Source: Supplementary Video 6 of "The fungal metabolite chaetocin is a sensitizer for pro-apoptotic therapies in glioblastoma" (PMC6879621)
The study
The authors treat human glioblastoma cell lines with chaetocin, a fungal metabolite and unselective histone methyltransferase inhibitor, alone or together with agents that trigger apoptosis, and follow what happens to the cells.

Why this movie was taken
It is one of a set of four live-imaging movies of U87MG cells (control, chaetocin, FasL, and both together). This one is the chaetocin-only condition (100 nM); no FasL, a death-receptor ligand, is added. Single panel, greyscale transmitted light, no fluorescent marker, 10x air objective, 37 °C and 5% CO2. Imaging began right after drug addition, with frames stated to be 5 min apart. The supplement gives 10 h of treatment, but the file has 288 frames, which at 5 min would be 24 h, so the real duration is uncertain. No clock or scale bar is visible in the first and last frames.

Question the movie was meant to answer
How do the shape, number and survival of U87MG cells change, if at all, over time in chaetocin alone?

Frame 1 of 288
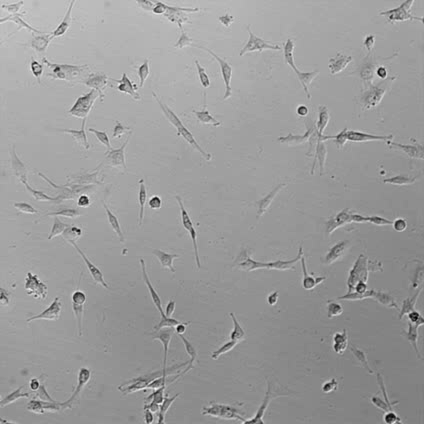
These U87MG glioblastoma cells grow as a sparse, adherent layer, each holding its shape through actin, microtubules and integrin adhesions that anchor it to the dish. Most are spread into spindles or several-armed forms with long, thin processes, some touching neighbours in chains, and wide gaps leave room to migrate and divide. Such tension-bearing shapes require intact adhesions and continuing metabolism, so most cells look viable.

Chaetocin has only just been added. It inhibits histone methyltransferases, including SUV39H1, and in other work also raises oxidative stress, partly through thioredoxin reductase. Loss of repressive histone methylation would have to act through altered transcription, so its effects should take hours, whereas oxidative injury could come sooner. With no FasL added, the movie asks whether the drug alone changes shape, proliferation or survival.

The population is already mixed. A minority of cells are round and compact; some may be in mitosis, when cells normally round up, while others are dark and probably dying or loosely attached. A few are knobbly and fragmented-looking, suggesting blebbing or death. These cells most likely reflect baseline turnover or handling rather than chaetocin, so later losses must be judged against them. Without a death marker, rounding alone cannot settle a cell's fate.

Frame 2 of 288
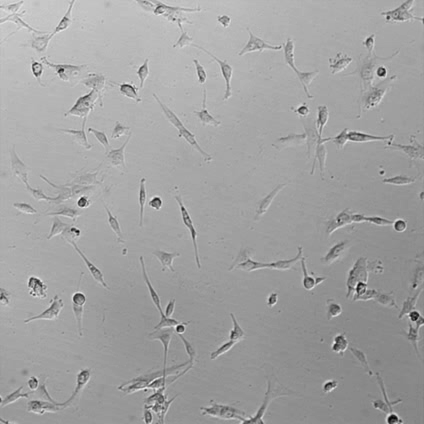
The cells are remodelling their edges while the population as a whole holds its adhesions. Nearly every spindle and multi-armed cell keeps its position and length, and no wave of rounding or detachment appears. One interval, nominally 5 min, is probably too short for altered histone methylation to reshape cells through transcription.

Individual cells do change quickly. A rounded cell in the open gap now bears short processes, as if probing or regaining the substrate; with no division seen, respreading after mitosis is only a guess. Near the upper right, spread cells show longer, fine processes, while a small star-shaped cell elsewhere has drawn in to a compact body. Such opposing changes fit ordinary turnover of actin protrusion and myosin contraction better than a uniform drug response.

Two of the knobbly cells have become more compact and rounded. Their surfaces are therefore still changing, which fits active blebbing better than inert fragments, but does not show whether these cells are dying or can recover.

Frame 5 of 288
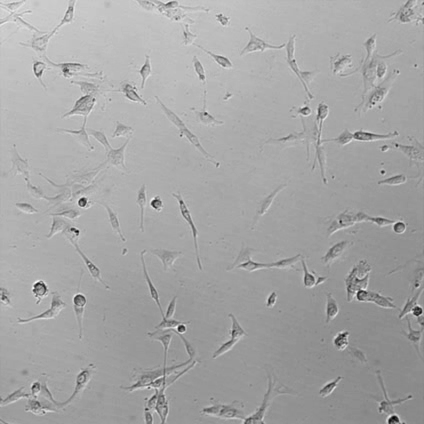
Several compact cells are regaining the substrate, while the rest of the layer keeps its adhesions. Over three intervals, nominally 15 min, a rounded cell near the lower right stretches into a spindle, a small dark cell below it elongates, and the dark round cell within the upper-right cluster flattens and pales. Such respreading needs actin-driven protrusion and new integrin contacts, so these cells are alive. That corrects the earlier suggestion that dark round cells are probably dying: some were only loosely attached, perhaps recovering from handling at drug addition.

Contraction continues elsewhere. A spindle near the top draws in its far end and shortens toward its leading process, as in tail retraction during migration, and one knobbly cell tightens into a rounder body.

Other round cells, including the smooth one at the end of a chain, stay round without dividing, so their state remains open. Chaetocin has caused no visible loss yet.

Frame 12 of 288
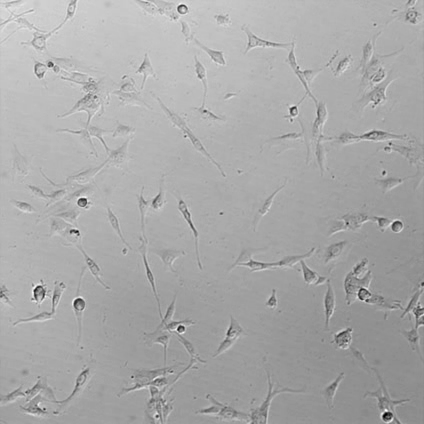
The cells are still consolidating their adhesions: respreading outpaces rounding, and no wave of death follows chaetocin. The clearest case is a dark round cell beside a spindle left of centre. Its blebbed surface first smooths and its body pales, then over the last few frames it flattens into a teardrop and extends a thin process. That order suggests cortical contraction relaxed before actin protrusion and new adhesion took over, so blebbing here was reversible rather than terminal. A dark, compact cell in the upper-left group likewise flattens, and several short cells elongate.

One cell at the top edge goes the other way, rounding within about two intervals into a smooth sphere that stays round through this frame. This could be mitotic entry or detachment; only division, respreading or fragmentation would tell.

Other round cells, including the smooth one at the chain's end, remain round and undivided. If frames are 5 min apart, that is nearly an hour, which makes an ordinary mitosis somewhat less likely but not excluded.

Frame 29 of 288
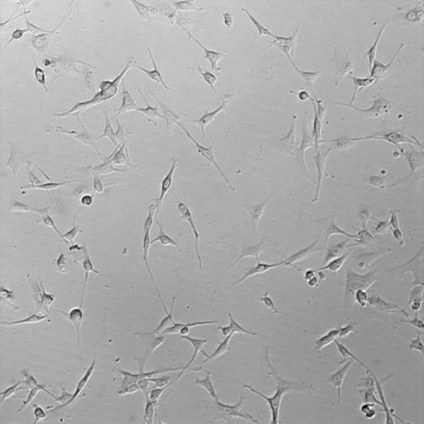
The population is dividing and migrating, with no net loss to chaetocin yet. The smooth round cell at the chain's end splits between frames 15 and 17 into two bodies that later elongate and attach, so it was in mitosis, correcting my earlier doubt. In the lower-right corner, a dark sphere present from the start becomes two similar bodies between frames 21 and 24. A cell right of centre rounds by frame 17, stays a single sphere for about ten frames and splits between frames 25 and 27. At 5 min per frame that is near the 50 min reported from rounding to chromosome segregation in untreated U251 glioblastoma cells (PMC8306299), so the spindle is probably working at normal speed and the nominal interval is plausible.

Adhesion remains reversible. The top-edge sphere flattens between frames 21 and 27 without dividing. The blebbed cell at lower left and the knobbly one at lower right flatten or elongate, whereas a rounded cell near the upper-right chain spreads into a spindle, then rounds again. Between frames 23 and 26 a broad, flat group at upper left gathers into a thick spindle, probably by actomyosin contraction.

Some cells, including the dark one left of centre, stay round and undivided throughout, so damage or arrest remains possible.

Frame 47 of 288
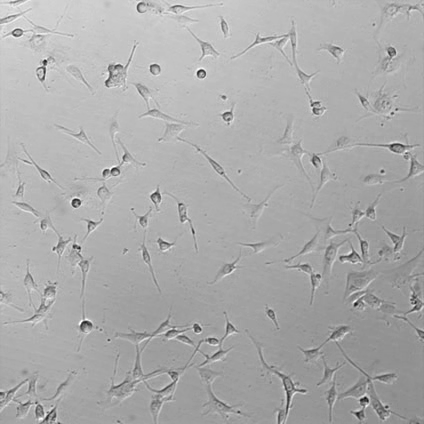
More cells are completing mitosis under chaetocin, alongside rounding that has not led to division. On the thick upper-left spindle, a round cell that had bulged from its upper side splits into two similar bodies between frames 35 and 36, so the mass is several cells with a mitosis riding on it. Left of centre, a spread cell gathers in by frame 35, is a smooth sphere by frame 38 and becomes two round bodies by about frame 44, probably daughters. The pair right of centre flattens and elongates from about frame 38, and one of the lower-right pair also elongates, which supports daughter cells over fragmentation.

Other cells round without dividing so far. A spindle in the central chain pulls in within three frames, loses its neighbour, stays round to about frame 44, then regrows short processes, so its collapse was reversible. Two upper cells round by frames 38–41 and one at the top edge by frame 40; all may be entering mitosis. The dark cell left of centre is unchanged.

The upper-left group retracts a long arm between frames 42 and 44 as another of its members rounds. Contraction around the new daughters explains its lobed outline more simply than injury does. Most cells remain attached.

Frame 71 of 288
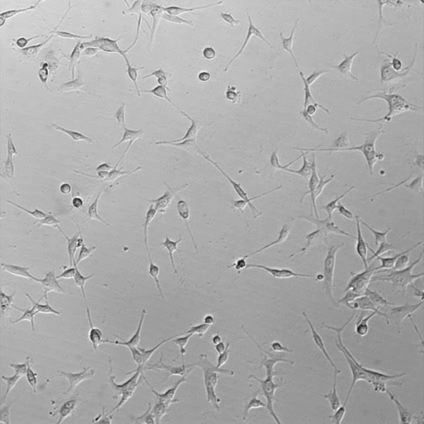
The cells are still cycling and respreading under chaetocin, with no collective loss of adhesion. The top-edge sphere becomes two similar bodies between frames 48 and 49, about nine frames after rounding. One of the two upper spheres follows between frames 50 and 51; the pair stays round for over 12 frames, then flattens and puts out processes by frame 71, so both were probably mitotic. The pair left of centre also flattens. The lobed upper-left group spreads into several elongated, linked cells, as expected if its new daughters and their neighbours are reattaching.

Rounding also continues. Between frames 67 and 69 a spread cell near the top becomes a smooth sphere, and another round cell appears left of centre by frame 67; either could be entering mitosis. Near the centre, a spread cell collapses by frame 51 into a dark, compact, irregular body and stays that way, which raises the possibility of injury more than mitosis does, though it has not visibly fragmented. At lower right, a spread cell gathers into a blebbed ball by about frame 53 and remains compact. The other upper sphere and the long-lived dark cell remain undivided, so arrest, damage or poor attachment is possible in a minority.

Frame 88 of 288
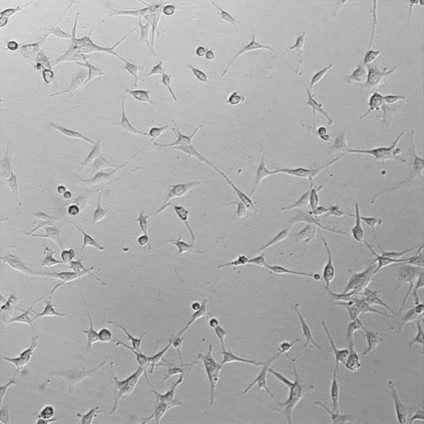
The cells are still completing mitosis under chaetocin, and rounding remains a two-way process. Two smooth spheres, the one newly formed near the top and the one left of centre, each become two similar bodies between frames 79 and 82. That settles both as probable mitoses, with the cortex and spindle machinery still able to divide the cell. Between the same frames the long-lived upper sphere flattens into a spindle without a visible division, so poor adhesion or mitotic exit without cytokinesis are both possible, but irreversible damage is now unlikely.

New rounding replaces what resolves. A spindle below the centre-left group withdraws its processes and is spherical by frame 77, then stays round; a knobbly cell in the left cluster contracts into a blebbed ball, and a broad upper-right cell gathers into a dark, compact body. These may be mitotic entry or contractile injury.

The dark, irregular central cell has elongated somewhat, which weakens injury as its explanation. The dark cell left of centre remains round and undivided. Most cells stay spread, with no collective death.

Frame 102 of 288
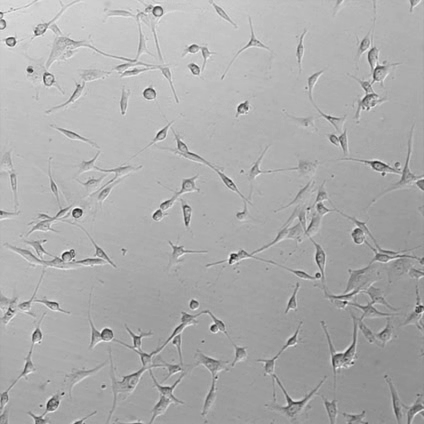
The newly divided cells are rebuilding adhesions and moving apart under chaetocin. The daughters left of centre lengthen by frame 93 and separate by about frame 97; one becomes a long, thin spindle by frame 100, while the other stretches toward the neighbouring group. The pair near the top responds more slowly, gaining processes by frame 102. This strengthens the case for completed mitoses and shows that actin protrusion and substrate attachment still work after division.

Rounding continues one cell at a time. A right-hand spindle gathers into a large round body by frames 93–95, and an upper-left spindle draws in between frames 97 and 102 to a smooth sphere. Both may be entering mitosis. The cell that rounded below the centre-left group at frame 77 has moved up against its neighbour and is teardrop-shaped from about frame 91, still undivided; partial reattachment after weak adhesion fits this better than mitotic arrest. The dark cell left of centre is unchanged.

In the upper-left cluster, a small dark body becomes distinct by frame 93 and stays compact, perhaps a dying cell or shed fragment. Most cells remain spread, with no collective death.

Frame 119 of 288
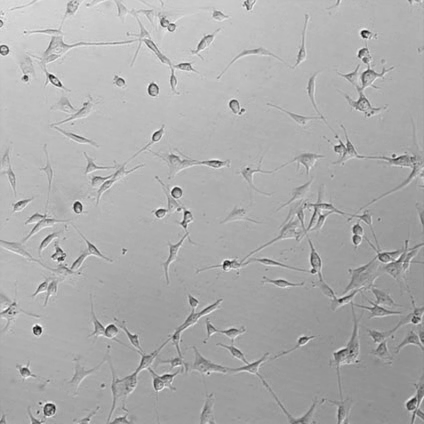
Chaetocin-treated cells are still completing mitosis, but a few now show more death-like contraction. The large right-hand round body blebs briefly and splits between frames 102 and 103, about nine frames after rounding, and the two bodies stay stacked. The sphere near the top edge becomes two similar bodies by frame 108. In the upper-right group, a smooth sphere formed by about frame 110 blebs at frames 116–118 and resolves into two unequal round bodies by frame 120, probably an uneven division, since cortical blebbing often accompanies mitotic exit in other cells.

Other cells keep rounding. One near the centre-left cluster is a smooth sphere by frame 107, while a lower-left chain cell becomes dark and compact by about frame 111. The cell that rounded at frame 77 remains a teardrop with a short process, so weak adhesion is its likeliest state.

The blebbed ball in the left cluster becomes a knot of bubble-like lobes by frame 111 and stays irregular. A pale upper-left spindle collapses between frames 111 and 116 into a small blebbed body. Apoptosis is possible in these two, but earlier blebbing reversed. Most cells stay spread.

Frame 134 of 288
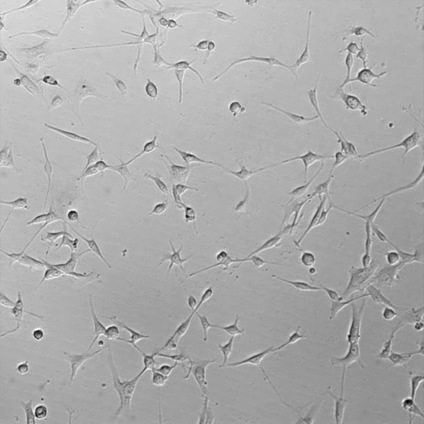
The chaetocin-treated cells are reversing much of the contraction that looked death-like at frame 119. The blebbed knot in the left cluster starts flattening by frame 129 and is spread by frame 134, with only a small dark knob at its edge. The collapsed upper-left body elongates again. Membrane integrity and actin-based adhesion have therefore probably survived, so apoptosis is now less likely for these cells.

Division continues. The sphere near the centre-left cluster splits between frames 122 and 123, roughly 16 frames after it rounded, and the two bodies then spread. The two unequal bodies in the upper-right group flatten and put out processes by about frames 129–131, as daughters would, and the compact cell above them also flattens. The stacked right-hand pair lengthens into a column, supporting completed mitosis.

New rounding persists: a right-of-centre spindle is a large sphere by frame 129, and a small spread cell at lower left draws into a compact ball. The cell that rounded at frame 77 changes between a teardrop and a short spindle, which favours weak, fluctuating adhesion over mitotic arrest. Most cells remain attached.

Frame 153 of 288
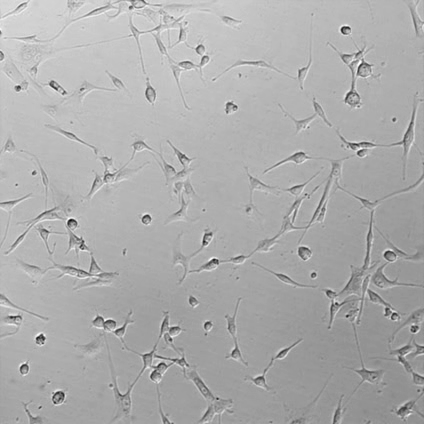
Rounding and respreading still run in parallel under chaetocin, but rounded cells resolve unevenly. The daughters near the top move apart and put out processes, and the star-shaped cell left of centre broadens into a flat form from about frame 143. Actin protrusion and adhesion therefore still work in these cells.

Contraction reclaims others. The uppermost cell of the upper-right group is a compact sphere by frame 143 and stays so, while a lower member rounds up again, so the recovery I noted there was only partial or temporary. A teardrop cell left of centre withdraws to a ball by frame 147. At lower left, a spindle retracts its long process between frames 150 and 153 and rounds beside an existing sphere; the pair looks like daughters but is not.

The large right-of-centre sphere has not divided since frame 129, and the dark cell left of centre is unchanged. A lower-left round cell is now lobed, possibly injured. Mitotic delay, weak adhesion or early damage could each explain these cells; most remain spread.

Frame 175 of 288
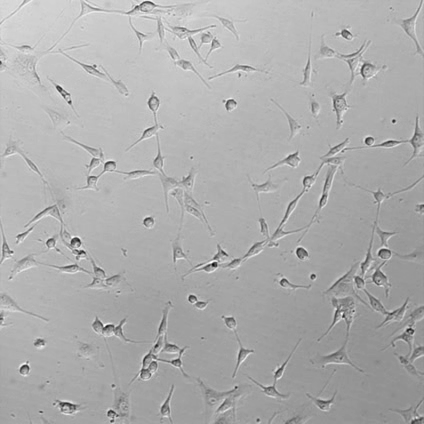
The chaetocin-treated cells are mostly rebuilding adhesions, while a few stay rounded without dividing. In the upper-right group, the lower rounded member leaves its neighbours and spreads, and the uppermost sphere regrows short processes by frame 175. A dark upper-left cell stretches into a spindle, and a lobed round cell at lower left flattens. Surviving actin and integrin function explains this, making irreversible damage less likely in these cells.

Contacts are also being remade. Left of centre, migrating cells pull into a linked chain by frame 168; between frames 171 and 175 its hub contracts to a ball and a neighbour shortens. A right-of-centre spindle likewise draws in to a rounded head with a tail.

The large right-of-centre sphere remains undivided since frame 129, nearly 4 h at the nominal interval, so mitotic delay or failed adhesion gains weight, though the uncertain timing limits this. No clear division appears here. Two small cells near the lower centre move together, so they are not new daughters. There is still no collective death.

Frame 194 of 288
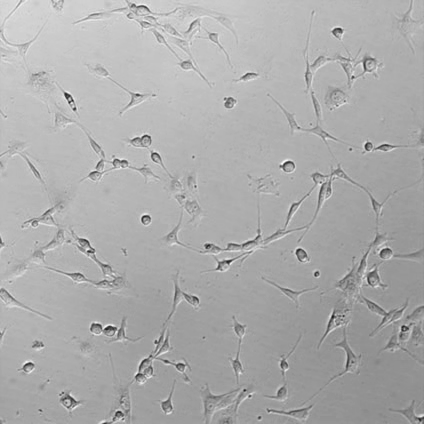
Mitosis continues this late under chaetocin: the chain hub that contracted at frame 175 splits into two similar bodies between frames 181 and 185. That rounding was therefore probably mitotic entry, and the daughters stay compact and attached within the chain.

Other rounding has not led to division. The cell at the top of the neighbouring chain becomes a smooth sphere by about frame 181 while its neighbour moves up against it, so the two are not sisters. A spindle right of centre is a sphere by about frame 185 and remains one.

Actin protrusion and adhesion still rescue many contracted cells. The dark cell left of centre, apparently the one round since frame 1, elongates along a neighbour's process between frames 184 and 193, so it was alive and poorly attached rather than dead or locked in mitosis. The right-of-centre cell with a rounded head and tail respreads, an upper-right cell flattens broadly, and the knobbly lower-left cell becomes star-shaped.

An isolated upper-central round cell becomes lobed, from blebbing, early injury or abnormal division. The large sphere undivided since frame 129 persists, strengthening delay or failed adhesion. Most cells remain spread.

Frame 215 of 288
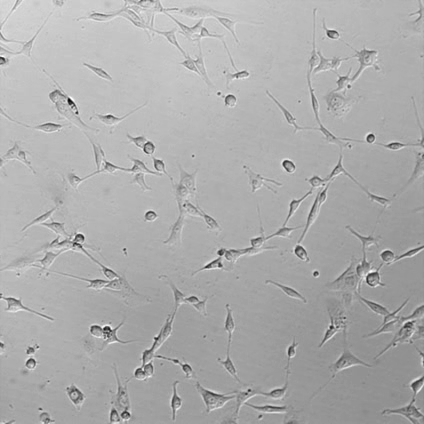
Daughter cells from the latest mitosis are rebuilding adhesions quickly: the two compact bodies in the left-hand chain flatten by frames 197–201, then lengthen and link with their neighbours, supporting completed cytokinesis late in chaetocin.

Actin-based spreading also reclaims older contracted cells. Between frames 211 and 215 the rounded cell in the upper-right group flattens into a broad polygon, and the lone round cell above it gains a process. The isolated lobed upper-central cell becomes a smooth sphere, so its lobes were probably reversible blebs rather than fragmentation. The broad upper-left cell draws its body together and moves against the dark-speckled spindle.

One cell now looks more death-like: a member of the paired spheres at lower left turns dark and knobbly by about frame 211, which could be apoptosis, although earlier blebbing often reversed. A left-cluster cell rounds up by frame 208. Several older spheres right and left of centre remain undivided, consistent with arrest or weak adhesion. I see no clear new division, and most cells stay spread.

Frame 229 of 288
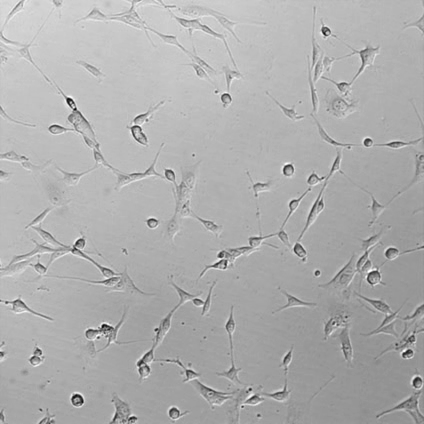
The chaetocin-treated cells keep cycling between contraction and reattachment, with no clear division over this interval. Right of centre, a rounded cell throws out coarse lobes by frames 222–224, then is a smooth single sphere again by frame 227. Cortical actomyosin contraction and blebbing, or a failed attempt at division, could explain this; the quick return argues against terminal fragmentation. Below it, a spindle shortens into a compact body by frame 220 and respreads with several processes by frame 229, so its adhesion machinery still works.

New rounding appears at lower left and near the lower centre, where two spread cells become smooth round bodies by about frames 220–222 without dividing; mitotic entry or weakened adhesion remains possible. Left of centre, a round cell and its neighbour draw into a compact pair, and a migrating spindle moves against them, so this cluster forms by contact.

The dark, knobbly lower-left cell has not recovered since about frame 211, which makes death more plausible. By contrast, the long-lived dark cell in the left cluster regains a process by frames 225–229, while the isolated round cell nearby, a ball since about frame 147, stays undivided. Most cells remain spread.

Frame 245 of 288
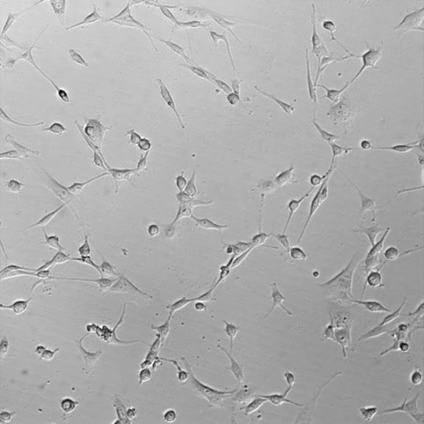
Most chaetocin-treated cells are still recovering from rounding, but at lower left a second cell now breaks up. The round partner of the dark, knobbly cell, smooth to about frame 232, turns within a few frames into a chain of small lobes by frames 234–238; by frame 245 the lobes are drawing together beside the first cell, which stays dark and knobbly. Sustained blebbing in one cell and rapid fragmentation of the other make apoptosis the likeliest reading, though no marker confirms it.

By contrast, the right-of-centre sphere, probably the one that threw out lobes earlier, flattens into a broad cell between frames 234 and 240. It had been round since about frame 185, some 4 h at the nominal interval, without a visible division, so mitotic arrest followed by exit or slow reattachment could both explain it.

Left of centre, a compact oval body bends, pinches by about frame 237 and forms two rounded bodies by frame 240, one then growing processes. Two cells had drawn together there, so separation is more likely than late cytokinesis.

Cells keep remaking contacts. The dark-tipped upper-left cell loses its broad neighbour, which contracts, while central cells link into a longer chain. Several spheres remain undivided; most cells stay spread.

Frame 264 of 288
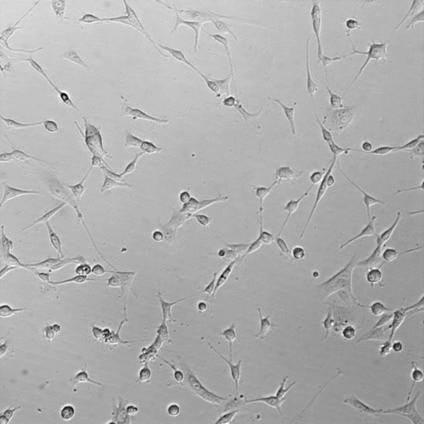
The chaetocin-treated cells keep repolarising and exchanging contacts, with no clear division over this interval. Above centre-left, a lone spindle draws in its ends, is compact by frame 255, then spreads along a new axis by frame 264. This is probably a migratory turn in which contraction clears the old polarity before actin protrusion sets a new one. The broad left-cluster cell rounds by frame 251 and elongates again, and the two bodies that pinched apart flatten, so both are probably viable, although their division remains unproven.

Contacts are temporary: the central chain I noted breaks by about frame 261, and its lower part gathers into a knobbly clump.

New contraction appears in the left-hand chain, where the long-lived dark cell, recently reattached, becomes a dark, blebbed ball by about frame 255 and stays so, and at lower right, where a broad flat cell gathers into a dark, rough sphere between frames 255 and 264. Either could be early apoptosis or reversible blebbing. At lower left the knobbly cell has not recovered, keeping death likely there, while its fragmented partner has regathered into a smoother lobe whose fate is unclear. Several older spheres remain undivided, but most cells stay attached.

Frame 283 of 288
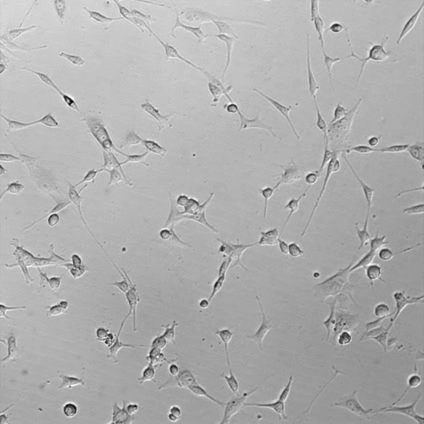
The chaetocin-treated cells still contract and reattach one by one near the movie's end, and one at lower right breaks up. That small sphere is smooth at frame 269, a granular clump by frame 272, and shrinks to scattered remnants by frame 283. So abrupt a collapse without recovery is the most death-like event so far, probably apoptosis or lysis. The rough sphere nearby pinches into two lobes from frame 266, then is a single compact body by about frame 282, so it has not divided.

Near the lower centre, a cell round since about frame 222 becomes two-lobed between frames 272 and 273, blebs, and is left with unequal lobes. Rounding lasted some 50 frames, about five times as long as the early mitoses here, so a delayed, abnormal division is plausible, although blebbing alone is possible.

In the left-hand chain, the dark, blebbed ball and its round neighbour press into stacked bodies, and the lower one pales and flattens, so that blebbing was probably reversible. The chain's far end pulls in its long arms between frames 273 and 277 into a ragged mass, then re-extends. A spindle above it becomes a smooth sphere by frames 275–277. The knobbly lower-left cell still has not recovered. Most cells remain spread, with no collective death.

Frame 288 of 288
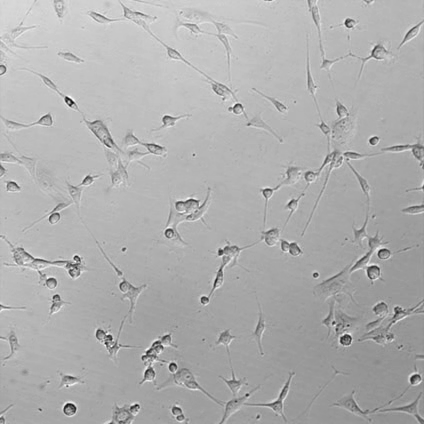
The chaetocin-treated cells end the movie as they have behaved throughout: most stay adherent and motile, while a minority contract and bleb. The lone spindle above centre-left is compact by frame 284 and by frame 288 extends a process along a new axis, another probable migratory turn. In the left cluster a small cell loses its link to a neighbour between frames 284 and 285 and pulls back, as actomyosin tension would do once the contact fails.

In the left-hand chain, the upper stacked body, probably the formerly smooth neighbour rather than the cell that blebbed first, breaks into small dark lobes from frame 284, while the lower body stays pale. Lobes also spread through the knobbly lower-central clump. Both could be early apoptosis, but the movie ends before their fate is clear.

Over the whole movie, chaetocin alone neither stops division outright nor causes mass death. Persistent undivided spheres suggest possible delay or weak adhesion in some cells, but attributing these or the blebbing to the drug requires the control movie.

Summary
U87MG cells balance integrin adhesion and actin protrusion, which spread and move them, against cortical contraction, which rounds them for division, migratory turning or death. From frames 2–12, many initially round cells respread, showing that early rounding was often poor attachment. Probable divisions are frequent in the first half: frames 15–17, 21–24, 25–27, 35–36, 43–44, 48–49, 50–51, 79–82 (two), 102–103, by 108, 116–120 (uneven) and 122–123, and daughters whose fate could be followed generally reattached. Most took about 7–17 frames from rounding to splitting, 35–85 min at 5 min per frame, close to the 50 min reported for untreated U251 glioblastoma cells (PMC8306299); this favours the nominal interval, and so a 24 h movie, over a 10 h one. By frame 134, blebbed cells that looked doomed at frame 119 had flattened. Divisions then become rare: one clear case at frames 181–185 and a late, abnormal-looking split at 272–273. Death-like events come late: a lower-left cell turns dark and knobbly by frame 211, its round partner breaks into lobes at 234–238, and a lower-right sphere disintegrates at 269–272. Most cells remain spread at frame 288.

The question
The movie answers this partly. Most cells in chaetocin alone stay attached and motile, with no collective rounding or death (frames 1, 134, 288). The area covered by cells rises by about a fifth between frames 13 and 121, then slips back to about a tenth above its start; in the paper's control movie it rises by about a third to frame 241. Cells cross the field edge, so this is only a rough guide to number. Death is limited to a few likely cases. Long-lived round cells, reversible blebbing, chains and isolated dark, lobed bodies also occur in the control, so none is specific to chaetocin. By contrast, in chaetocin plus FasL most cells are round and fragmented by frame 96, and the covered area halves. Chaetocin at this dose therefore kills few cells by itself over this time. Exact survival needs a death marker.

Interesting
1. Blebbing often reverses: contracted cells at frame 119 were spread by 134. The dark cell round from frame 1 elongated near frame 190 and reattached before blebbing again. This could be transient actomyosin contraction or recovery from sublethal stress. I am fairly confident of the reversal, not its cause. Caspase-3/7 and annexin V reporters, with ROCK inhibition, would separate these.

2. Divisions cluster before frame 127, and later only one is clear, whereas the control shows at least five likely ones over the same later period. Chaetocin might slow mitotic entry or exit after several hours; it causes G2/M arrest in gastric (PMC6813365) and colorectal (PMC8578663) cancer cells. Some later spheres stay round for about 50 frames, then flatten or split unevenly, as delayed mitosis might, but the control has long-lived spheres too. Confidence is low to moderate, from one field per condition and no blinded count. H2B-fluorescent cells, tracked with a control, would show mitotic timing.

3. Cells repeatedly form and break chains, and lone spindles contract before extending along a new axis (frames 251–264, 284–288). Tension may clear the old polarity before a turn. I am confident of the shape changes and moderately so of the mechanism. Live actin and adhesion markers, with myosin II inhibition, would test it.

